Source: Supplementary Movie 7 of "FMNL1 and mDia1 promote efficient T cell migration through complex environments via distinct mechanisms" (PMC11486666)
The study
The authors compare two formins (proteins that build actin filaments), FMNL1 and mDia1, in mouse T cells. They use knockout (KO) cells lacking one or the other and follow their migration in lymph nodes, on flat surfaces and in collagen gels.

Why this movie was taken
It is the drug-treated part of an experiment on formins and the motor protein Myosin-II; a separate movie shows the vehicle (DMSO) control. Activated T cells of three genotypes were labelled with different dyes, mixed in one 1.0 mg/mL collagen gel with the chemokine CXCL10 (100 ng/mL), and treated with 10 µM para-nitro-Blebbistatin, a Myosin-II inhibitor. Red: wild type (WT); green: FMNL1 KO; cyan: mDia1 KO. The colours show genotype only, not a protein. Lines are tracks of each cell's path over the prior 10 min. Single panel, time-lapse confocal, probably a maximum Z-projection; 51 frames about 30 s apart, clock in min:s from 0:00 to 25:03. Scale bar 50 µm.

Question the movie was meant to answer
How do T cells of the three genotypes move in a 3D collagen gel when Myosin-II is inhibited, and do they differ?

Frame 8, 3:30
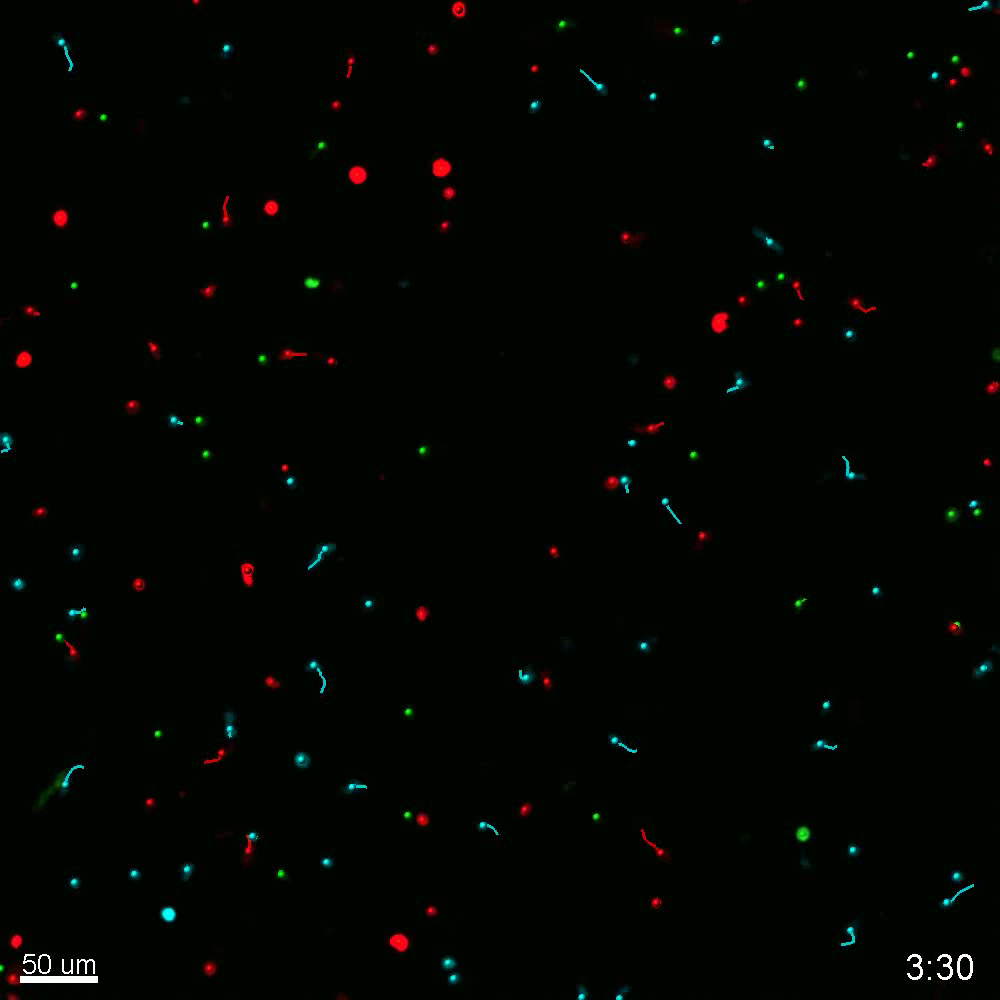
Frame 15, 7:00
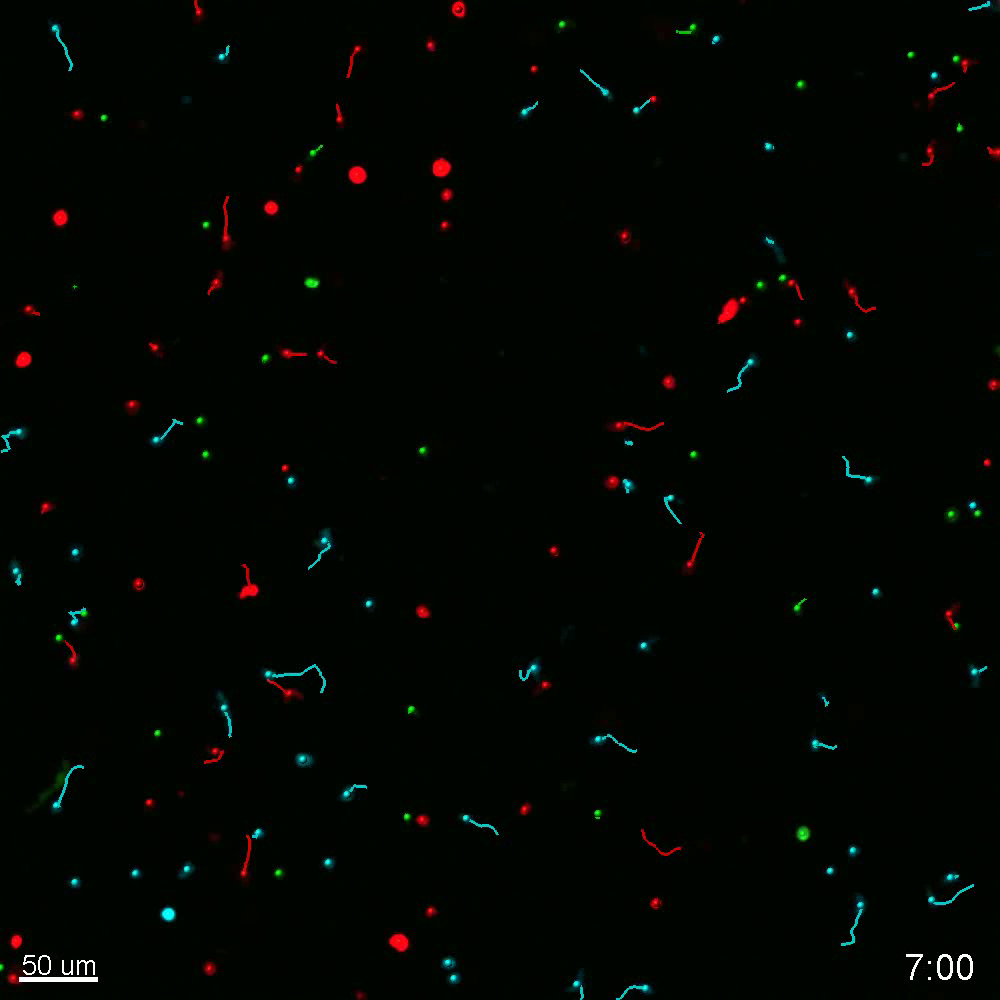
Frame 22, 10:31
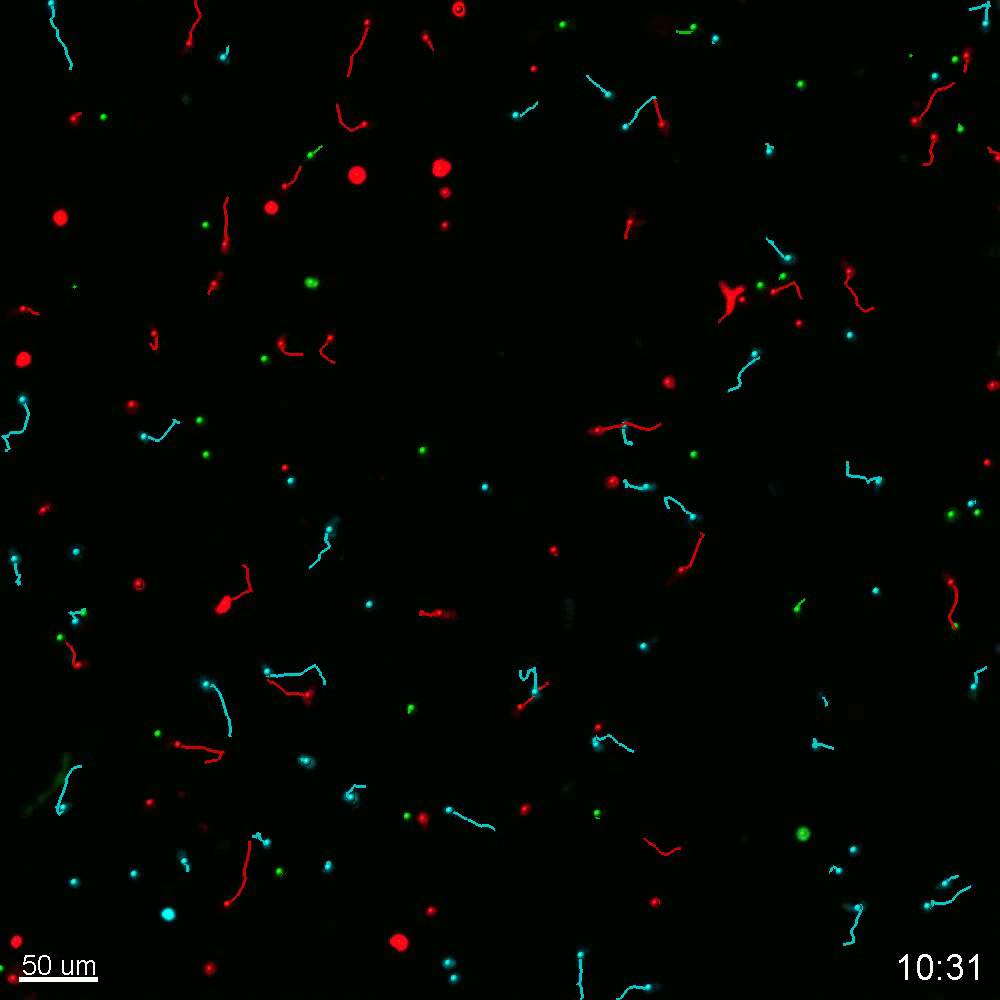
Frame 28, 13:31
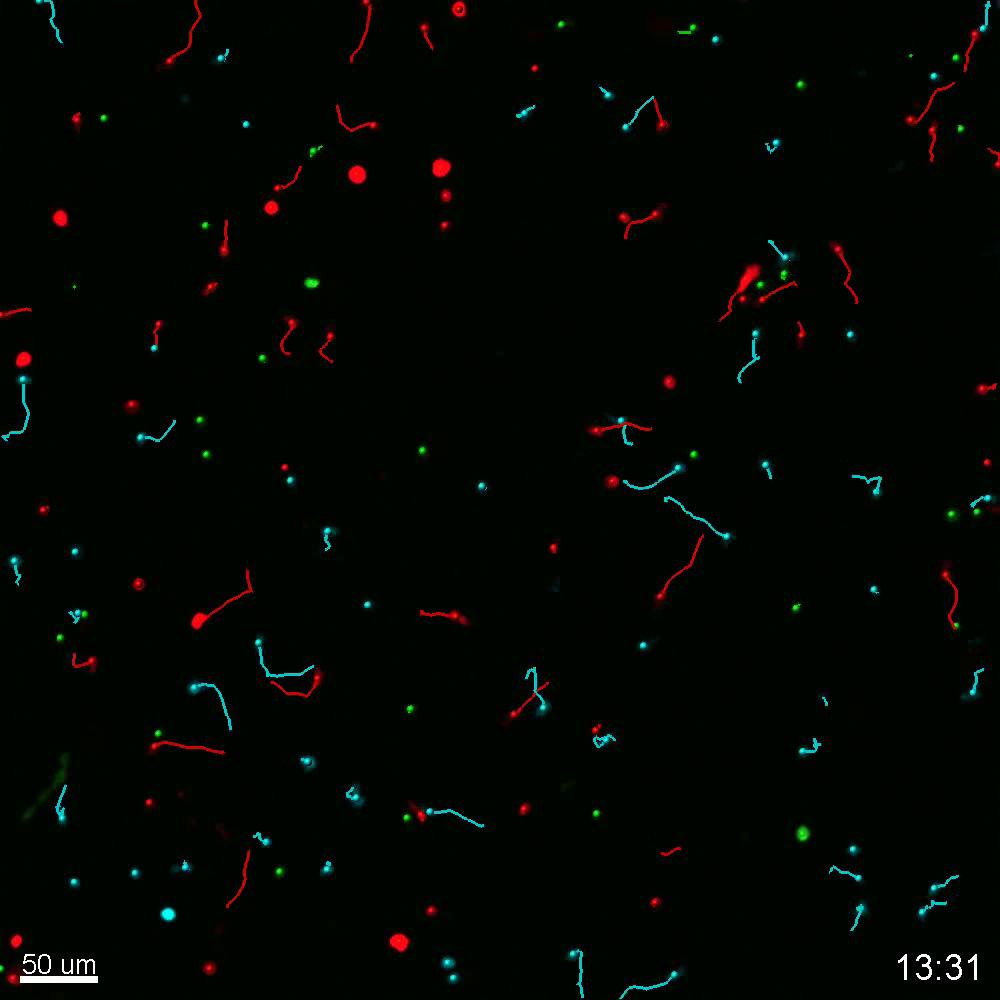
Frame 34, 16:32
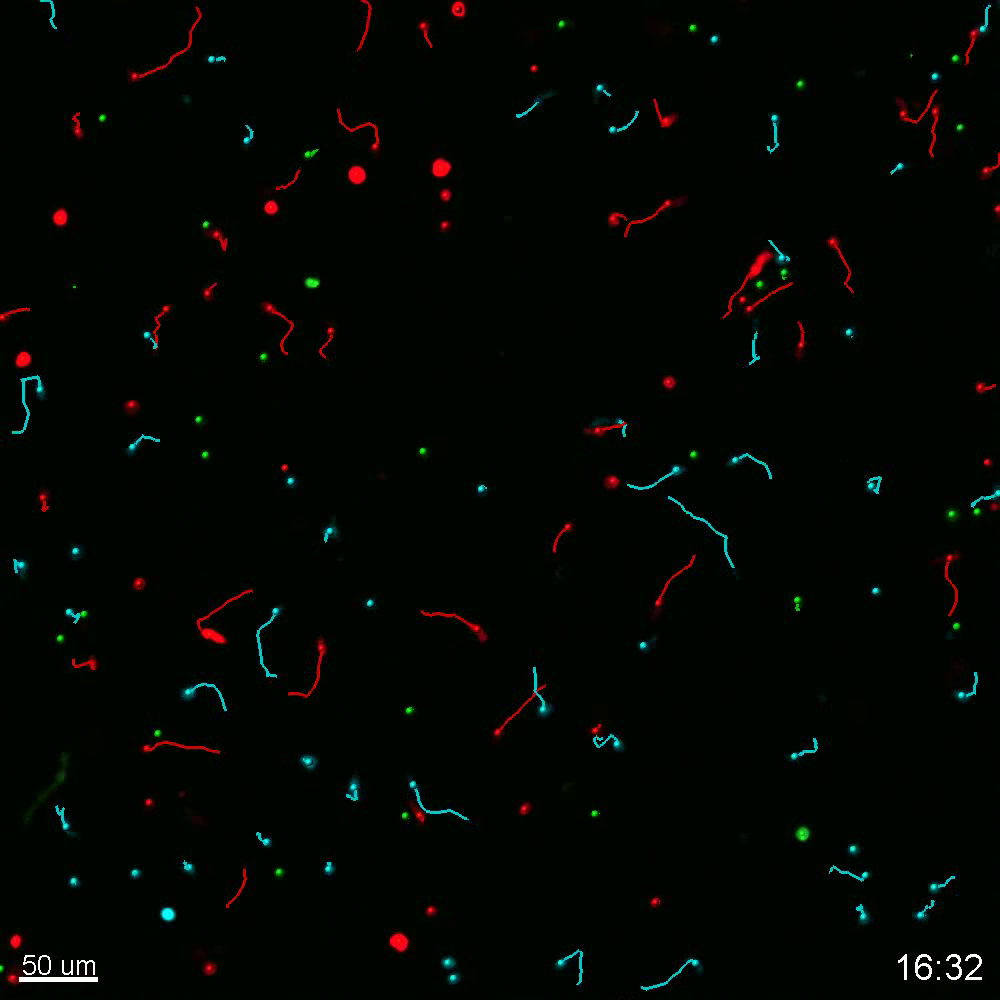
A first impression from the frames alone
With Myosin-II inhibited, FMNL1 KO cells nearly stop while mDia1 KO cells crawl like WT. Seen: long trails belong to WT and mDia1 KO cells, and FMNL1 KO trails stay short or absent even where the other genotypes pass close by. Earlier counts: 1 of 28 FMNL1 KO tracks exceeds 10 µm here, against 21 of 42 in the separate DMSO movie. Inference: FMNL1-built actin and Myosin-II may be partly redundant ways of moving the body, and mDia1 does not substitute for FMNL1.

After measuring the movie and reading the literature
FMNL1-lacking T cells stall when myosin is blocked
In a collagen gel with the motor protein Myosin-II blocked by a drug, only 2 of 27 tracked T cells lacking FMNL1 moved more than 10 µm, against 39 of 59 lacking mDia1 and 32 of 65 normal cells, which is the result the source paper itself reports.

T cells in collagen can be driven by growing actin filaments and by Myosin-II contraction. The movie asks which of two actin-building formins a T cell needs once Myosin-II is blocked.

What cannot be tested comes first. Washout, FMNL1 re-expression, genetic Myosin-II loss, a viability dye and a dye swap under the drug would be needed to show cause, and no second blebbistatin movie exists.

What is seen is clear. In the drug-treated gel 2 of 27 FMNL1 knockout cells moved more than 10 µm, against 39 of 59 mDia1 knockout and 32 of 65 wild-type cells around them. A stricter tracker gave 1 of 28, the first reader's count. Adding broken tracks of 4 min or more left it at 2 of 30, against 49 of 80 and 45 of 101, so lost tracks do not hide moving cells. Sharing one field rules out drift and focus. FMNL1 knockout cells shown in the same green move in all four tracked movies without blebbistatin.

Some measurements went against the paper's wider picture. My trackers did not show the drug slowing wild type much, nor FMNL1 knockout being slower than wild type in vehicle. Fast tracks break in the compressed projection, so I do not rely on the vehicle wild-type values; the paper's own 3D data show both effects.

Death of the green cells is the main rival. One green cell fades, and my in-place motion measure is confounded by cell size and drawn spots. The authors report removing immobile cells without cytoplasmic motion at similar percentages per genotype. That makes death less likely but does not exclude it.

The best explanation is inferred: FMNL1 and Myosin-II contribute partly independently, so losing both leaves almost no drive, and the mDia1 still present does not suffice. 'Redundant' is too strong; the paper calls the effects non-redundant and finds that FMNL1 loss alone already impairs movement.

None of this is new. The paper gives it a Results section citing this movie, plots it in Figure 5, shows it per experiment in Supplementary Figure 3, and draws the model in Supplementary Figure 7. The group's 2020 FMNL1 paper is the next nearest; the passages I read do not combine FMNL1 loss with Myosin-II inhibition. The observation is confirmed, the mechanism is only partly supported, and the finding belongs to the source paper.

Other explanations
1) Dead or dying FMNL1 KO cells, about 8%. For: they are small, round and still, and one fades. Against: FMNL1 KO cells move in vehicle, and the authors removed immobile cells with no cytoplasmic motion at similar percentages per genotype. My patch-change test (24 stationary FMNL1 KO 0.143, 14 mDia1 KO 0.156, 18 WT 0.085, 5 large spheres 0.02-0.06) does not decide: size and drawn spot marks confound it, and for the same reason the end/start brightness of 0.94 says nothing on viability. 2) Green-dye toxicity: excluded for the label alone by four movies with green FMNL1 KO cells moving, provided display colour means the same dye; a dye-by-drug interaction is untested, and the Methods passages read mention no dye swap. About 5%. 3) Off-target drug effect: only blebbistatin-type drugs were used; dose dependence at 3 and 10 µM does not prove the target. About 10%. 4) Tracker loss of fast FMNL1 KO cells: rejected by the fragment test, 2/30, 0.76 µm per 2 min. 5) Movement in Z hidden by projection: the paper's 3D trajectories collapse too. Under 2%.

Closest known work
Nearest: PMC11486666, the source paper (opened): same experiment, same result, same explanation. Nothing is left as new. Next: PMC7308091 (opened, keyword passages only): same group; FMNL1 KO T cells are impaired in transmigration, FMNL1 re-expression was tested in 3 µm transwells, and Myosin-IIA is cited as squeezing the nucleus; the passages read show no combination of FMNL1 loss with Myosin-II inhibition and no 3D gel comparison with mDia1 KO. PMC13632457 (not opened; title and opening): Daam, FMNL and mDia formins in melanoma cortex, a lead only.

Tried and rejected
A check failed on a missing module; a check returned no output and was rewritten as a check. The first tracker missed most red cells, so its WT numbers were dropped; a check shows why (red spot centres are barely brighter than the cell). Vehicle WT speed from my trackers disagrees with the paper and was not used. Patch change and brightness as a test of life: rejected as confounded. mDia1 KO faster than WT under drug: 39/59 vs 32/65, p=0.07, not established here, and already in the paper for speed.

